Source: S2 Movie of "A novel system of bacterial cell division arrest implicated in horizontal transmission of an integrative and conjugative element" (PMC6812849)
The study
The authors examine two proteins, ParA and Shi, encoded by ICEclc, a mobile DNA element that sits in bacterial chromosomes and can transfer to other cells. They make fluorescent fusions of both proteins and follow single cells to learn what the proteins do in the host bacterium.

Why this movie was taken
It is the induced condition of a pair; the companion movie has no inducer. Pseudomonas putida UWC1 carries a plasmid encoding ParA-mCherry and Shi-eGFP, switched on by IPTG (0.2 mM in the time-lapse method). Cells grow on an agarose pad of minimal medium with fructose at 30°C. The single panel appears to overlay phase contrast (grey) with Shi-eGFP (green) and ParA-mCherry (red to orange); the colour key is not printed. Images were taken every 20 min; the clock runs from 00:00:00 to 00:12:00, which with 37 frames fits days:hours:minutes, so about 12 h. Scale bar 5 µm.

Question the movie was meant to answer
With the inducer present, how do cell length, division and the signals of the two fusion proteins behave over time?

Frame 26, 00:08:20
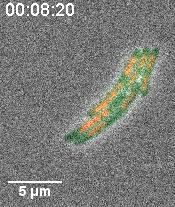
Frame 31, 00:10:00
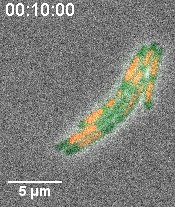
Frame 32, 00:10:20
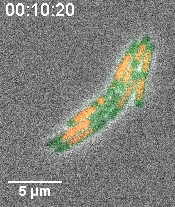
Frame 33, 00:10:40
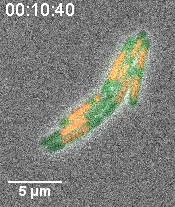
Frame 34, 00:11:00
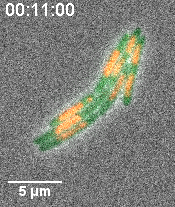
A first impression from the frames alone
The number of large ParA-mCherry zones seems to stop rising while the cells keep growing. By eye I count about nine large zones at 8:20 (two in the brightest cell, one in the lower inner cell, two each in the lower outer rod, inner upper cell and outer upper cell) and about nine at 12:00, ignoring small transient spots. Earlier notes give about 1.26-fold area growth for 8:20 to 10:00, and growth continues after that. The late divisions share out existing zones, and no new doubling of a zone is clear. If zones mark nucleoids, chromosome replication or separation may have stalled while wall growth went on. Some chromosomal ParA (Soj) proteins are known to regulate the replication initiator DnaA, so a replication block upstream of septation is possible. This competes with the notes' guess that the delay lies at septum assembly.

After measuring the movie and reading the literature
DNA-marked zones stop multiplying while cells grow
In one small colony making two proteins from a mobile DNA element, the cells keep growing from about 8 to 12 hours, yet eight of nine ParA-marked zones (which match the chromosome mass) show no split, a delay in chromosome separation that the source paper already reports.

What cannot be tested here comes first: the movie has no DNA stain, no origin labels and only one induced colony, and the uninduced movie shows no ParA-mCherry zones in the frames sampled. The colony can show whether marked zones split, but not whether DNA replication stops.

ParA-mCherry overlaps the Hoechst-stained chromosome in the paper's images, so its zones are an indirect count of nucleoids. The first reader's count holds: I see nine large zones at 8:20 and nine at 12:00. Profiles along each zone show no clear split in 8 of 9 by the end; the lowest zone has a dip to 0.54 and may be dividing. Colony area meanwhile rises 1.55-fold.

The evidence is not one-sided. Automated counts give 9 to 7, 10 to 10, or 9 to 12, depending on how readily touching zones are split. Growth implies a doubling time near 350 min, so nine zones would become about 14, not 18. At most one split has a probability of about 0.009 under balanced growth, but three splits, the permissive count, would not be surprising (0.17). About 12% of cell pixels are red-saturated by the end.

The zones change shape: 8 of 9 lengthen, and one reads shorter. Their share of colony area is about level at five of six thresholds, but rises at a fixed high one. Longer zones fit replication without separation, and equally a fixed amount of DNA spreading in a longer cell. Beside one zone, two small satellites come and go and have vanished by 11:20; an aborted separation is possible, from one event.

The source paper already holds the main finding. Using the same marker, the authors found that the time from birth to visible nucleoid separation lengthens in later generations and contributes most to the division delay. They show long single-nucleoid cells at 16 h and propose inhibited replication or segregation, citing Soj and DnaA. The post-separation phase is longer too, so a smaller septum-side delay coexists.

The reader's choice of a block upstream of septation is therefore supported as delayed separation, at about 80%. A replication-initiation block remains untested. In B. subtilis the ParA monomer inhibits DnaA while the DNA-bound dimer promotes initiation; the ParA visible here is DNA-bound, though unseen monomer is possible. What remains beyond the paper is a zone count for one colony and one odd satellite event.

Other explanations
1) Replication initiation blocked through DnaA (a mechanism nested inside the best explanation; about 20%). For: the authors draw the Soj parallel. Against: no DNA or origin data; in B. subtilis the ParA-ADP monomer inhibits DnaA and the DNA-bound ATP dimer promotes initiation (PMC7614844), and the ParA seen here is nucleoid-bound, although invisible monomer is not excluded.
2) Slow but balanced cycle, with no specific segregation delay: about 10%. For: growth implies a doubling time near 350 min, so few splits are due in 220 min, and the permissive count fits. Against: at most one clear split in nine where about five are expected.
3) Crowding and saturation hide real splits: about 8%. For: about 12% saturated pixels, cutoff-dependent counts. Against: the three best isolated zones (top mid, top right, right lower) have dips no deeper than 0.79 and are not merged with neighbours.
4) Septum assembly alone blocked, nucleoids separating normally: about 2%. Against: predicts rising zone number. The paper does find T_G also longer, as a smaller contribution, so a septum-side delay may coexist.

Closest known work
Nearest, opened: PMC6812849 (source). Same strain, marker, movie set and conclusion; it plots T_S and T_G per cell, not zones per colony. What is left as new is only a per-colony zone count, the lengthening of 8 of 9 zones, and one pair of fading satellite zones. 
PMC7614844 (opened, passages): B. subtilis ParA/Soj regulates DnaA; different organism, and the inhibitory form is the monomer. 
PMC7376268 (opened, passages): blocking DNA synthesis in E. coli stops division, giving filaments with dispersed nucleoids; similar outcome, different cause. 
PMC9945499 (abstract opening only): raised ParA in Caulobacter gives extra origins, the opposite of a replication block. 
PMC6561031 (abstract opening only): ICEclc excision and replication in P. putida, a different question.

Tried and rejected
Fixed-threshold connected components merge touching zones and give falling counts late, so I used saddle splitting at three cutoffs and axis profiles. Phase-only colony area failed in both movies as crowded cells lose contrast, so no growth comparison with the uninduced movie is claimed. A steady zone share of colony area was tested at six threshold choices and failed at one, the fixed high threshold, so it is not offered as a strict constant. Searches for nucleoid scaling and initiation-blocked nucleoids gave no direct match.

